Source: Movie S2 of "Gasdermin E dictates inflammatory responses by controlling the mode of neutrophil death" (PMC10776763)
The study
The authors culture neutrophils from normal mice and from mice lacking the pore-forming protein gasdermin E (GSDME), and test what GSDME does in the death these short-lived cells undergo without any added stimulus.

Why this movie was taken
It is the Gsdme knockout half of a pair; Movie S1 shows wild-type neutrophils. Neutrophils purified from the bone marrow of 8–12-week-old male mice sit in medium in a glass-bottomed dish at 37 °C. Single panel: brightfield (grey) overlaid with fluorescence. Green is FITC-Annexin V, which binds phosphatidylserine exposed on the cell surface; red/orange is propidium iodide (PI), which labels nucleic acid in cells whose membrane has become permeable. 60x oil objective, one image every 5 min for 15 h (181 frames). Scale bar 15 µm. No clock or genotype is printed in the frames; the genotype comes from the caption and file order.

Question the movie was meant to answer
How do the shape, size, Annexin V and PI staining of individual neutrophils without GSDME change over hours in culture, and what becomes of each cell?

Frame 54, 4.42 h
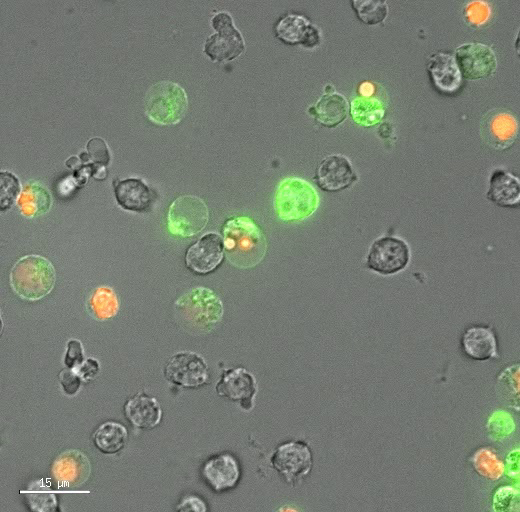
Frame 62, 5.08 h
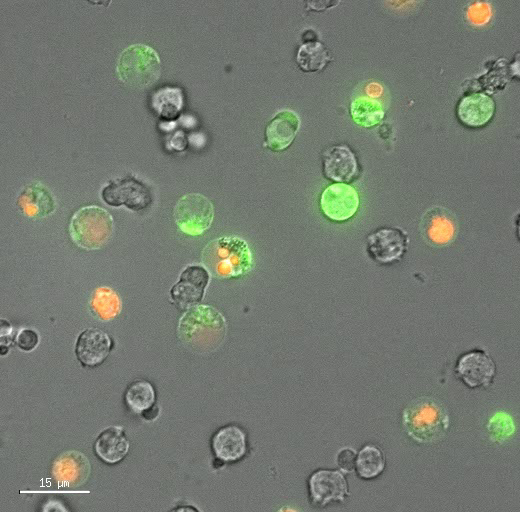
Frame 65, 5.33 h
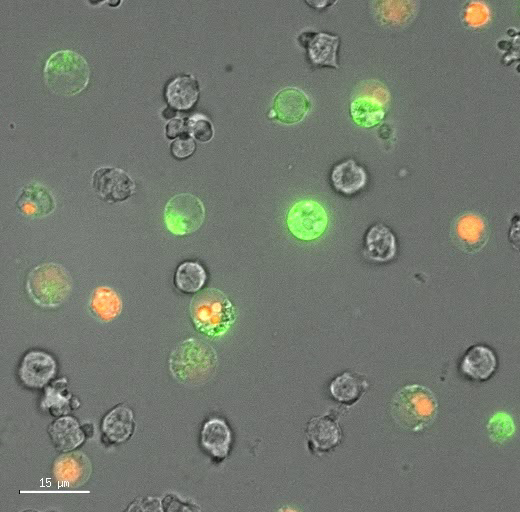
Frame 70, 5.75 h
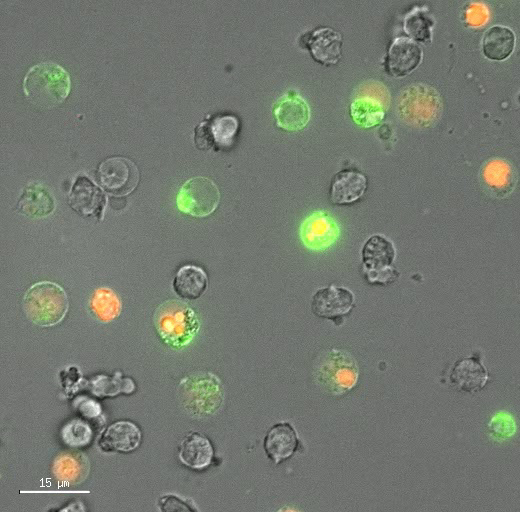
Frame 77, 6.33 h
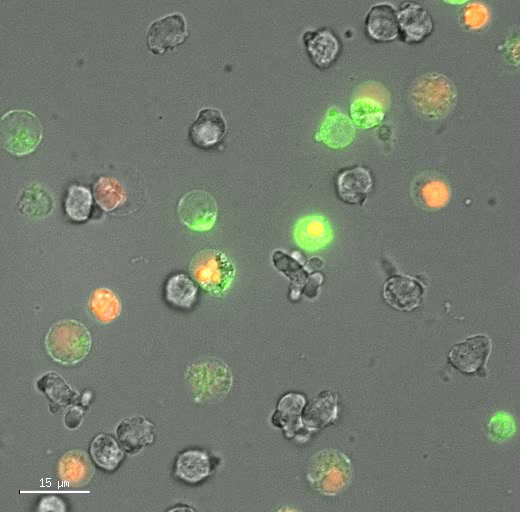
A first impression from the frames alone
An unlabelled neutrophil stays beside the same corpse for many hours, with its knob or lobe repeatedly at the contact. Seen: from about 3.0 to 14.1 h, nearly every frame shows an unlabelled neutrophil touching or very near the cell that ballooned at about 3.2 h. A dark knob, lobe or stalk sits at the contact at 3.83, 4.25, 5.08, 7.25, 9.42, 9.75, 10.75, 11.08, 11.33, 13.67 and 13.83 h. The pair shifts together by tens of micrometres, while the small PI-positive corpse nearby stays in place. The earlier notes read this cell's lobing as reversible blebbing. Inference: the lobe may be a repeated attempt to engulf or nibble the corpse, or a tether by which a live cell drags it. Lasting lack of Annexin V would make this one of the longest-surviving cells. Identity is uncertain, because different neutrophils could have taken turns, and other ghosts also drift.

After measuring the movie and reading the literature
Living neutrophil holds one dead neighbour for hours
In one pair in one movie, a living neutrophil stayed beside the same dead neutrophil for about 11 hours, often with a knob at the contact; the corpse tended to turn with it and stopped moving when it left, with no visible sign of being eaten.

Neutrophils die within a day in culture, and here living and dead cells share a dish. The first reader noticed an unlabelled neutrophil that seemed to stay with one corpse. It does: the pair is together in 136 of 136 frames, 3.0 to 14.25 h, with no visible change of partner. What follows rests on this one pair, plus one 2-h pair in the same movie.

What could not be shown comes first. The two cells do not move step for step (r = 0.10-0.16), no better than corpse and free ghosts (0.05-0.19). Large steps split 21 toward and 21 away from the live cell. Towing is therefore unsupported. No experiment here identifies the knob or the adhesive.

Evidence for a tether is rotational. The corpse has a granular Annexin-bright side and a PI-stained side. As the live cell moved round, the PI side tended to face it (R = 0.84; best time-shifted control 0.49). Two of two free ghosts ignored it (R = 0.25 and 0.04). The support comes from two of four quarters of the record; in the others the bearing alone was as consistent, and before frame 61 the PI side was 56° off. When the live cell left, the corpse became still: 0.04 µm per step for 40 min, against 1.96 µm in frames 61-140 and 0.57 µm in 141-167, with no equally still window before. Both ghosts kept moving. This is one release, and chance sticking to the glass cannot be excluded.

In masked, rotated crops, 33 of 37 scorable lobes lay within 60° of the corpse (12 expected), from 56 frames. The masking leaked and frames are not independent; an automatic detector failed and saw no bias. In the second pair a dark knob joins the live cell to the nuclear side of a lysed cell, and the cell leaves with the knob trailing. A uropod is a reasonable inference, not a result.

Eating is not supported: corpse area and signals do not decline, and the live cell gains neither colour. Unlabelled nibbling remains possible.

The paper does not describe such contacts in the passages, Fig. 1 and supplements examined. Neutrophil cannibalism (PMC10787834) and uropod-held cargo (PMC3174955) are known; a long attachment without uptake was not found. The wild-type movie was only sampled, and this movie's genotype is in some doubt.

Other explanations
1. Repeated attempts to engulf or nibble (about 15%). For: knob returns to the contact for hours; neutrophils can eat dying neutrophils. Against: no cup seen; corpse area 91-101 µm2 with no net loss, signals not falling, no label gained by the live cell. Undetectable or unlabelled nibbling remains possible.

2. Loitering or crowding without a physical link (about 20%). For: weak step correlation, no better than with free ghosts; unlabelled cells often rest by others. Against: the axis follows the bearing over the whole record (0 of 92 time shifts as high), constant separation over 38.6 µm, stillness after release.

3. Several neutrophils taking turns (about 5%). For: 5-min gaps. Against: no handover seen in any of 136 frames.

4. Drift, flow or stage movement (about 3%). For: free ghosts step as far as the corpse, so translation alone proves nothing. Against: ghost steps do not follow the corpse; small corpses stay put, 0.08-0.13 µm per step; the corpse stops while ghosts move on.

5. Passive glue (DNA or membrane from the lysed cell): about 40%, as the mechanism of the tether rather than an alternative. For: attachment near the PI-rich side in both pairs. Not testable here.

6. Knob is an early apoptotic bleb (about 20%). For: other cells lobulate, and Fig. 1b shows knobbed cells in its apoptosis rows. Against: usually at the contact, and the cell stays unlabelled for 11 h.

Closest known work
Nearest, opened (passages): PMC10787834, a review of neutrophils clearing apoptotic cells including other neutrophils ('neutrophil cannibalism'). Same: neutrophil engaging dead neutrophil. Differs: uptake; passages read describe no hours-long attachment without uptake.

Opened (passages): PMC3174955, Neisseria attach to the neutrophil uropod and hitchhike; it calls the uropod non-phagocytic and rich in adhesion receptors, although it also suggests that bacteria enter there. Same: cargo at the rear. Differs: bacteria, pili.

Abstracts only: PMC1716176 (neutrophil cannibalism in mouse lung), PMC5826238 (phagocytosis of bulky particles), PMC3808352, PMC9630475 and PMC10431918 (uropod retraction or detachment), PMC4965216 (homotypic neutrophil aggregation).

Left as new: duration (about 11 h) and corpse turning with an attached live neutrophil without detected uptake, in 1 pair.

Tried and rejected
Automatic largest-protrusion angle: no contact bias (15 of 45 within 60°, mean direction away); it removed knobs visible by eye, so it was discarded as a failed instrument, not counted for or against. First live-cell track lost the cell at frame 114; redone and inspected; marks after 172 in a check are invalid. First ghost tracks jumped onto the corpse; redone with the corpse excluded. Axis-to-bearing R for immobile corpses in a check (0.74, 0.90) is high only because both angles hardly change; it shows that R alone is weak evidence without time shifts. Towing direction: positive mean projection vanished for large steps with the mid-step axis. Corpse loss or label transfer: not found.

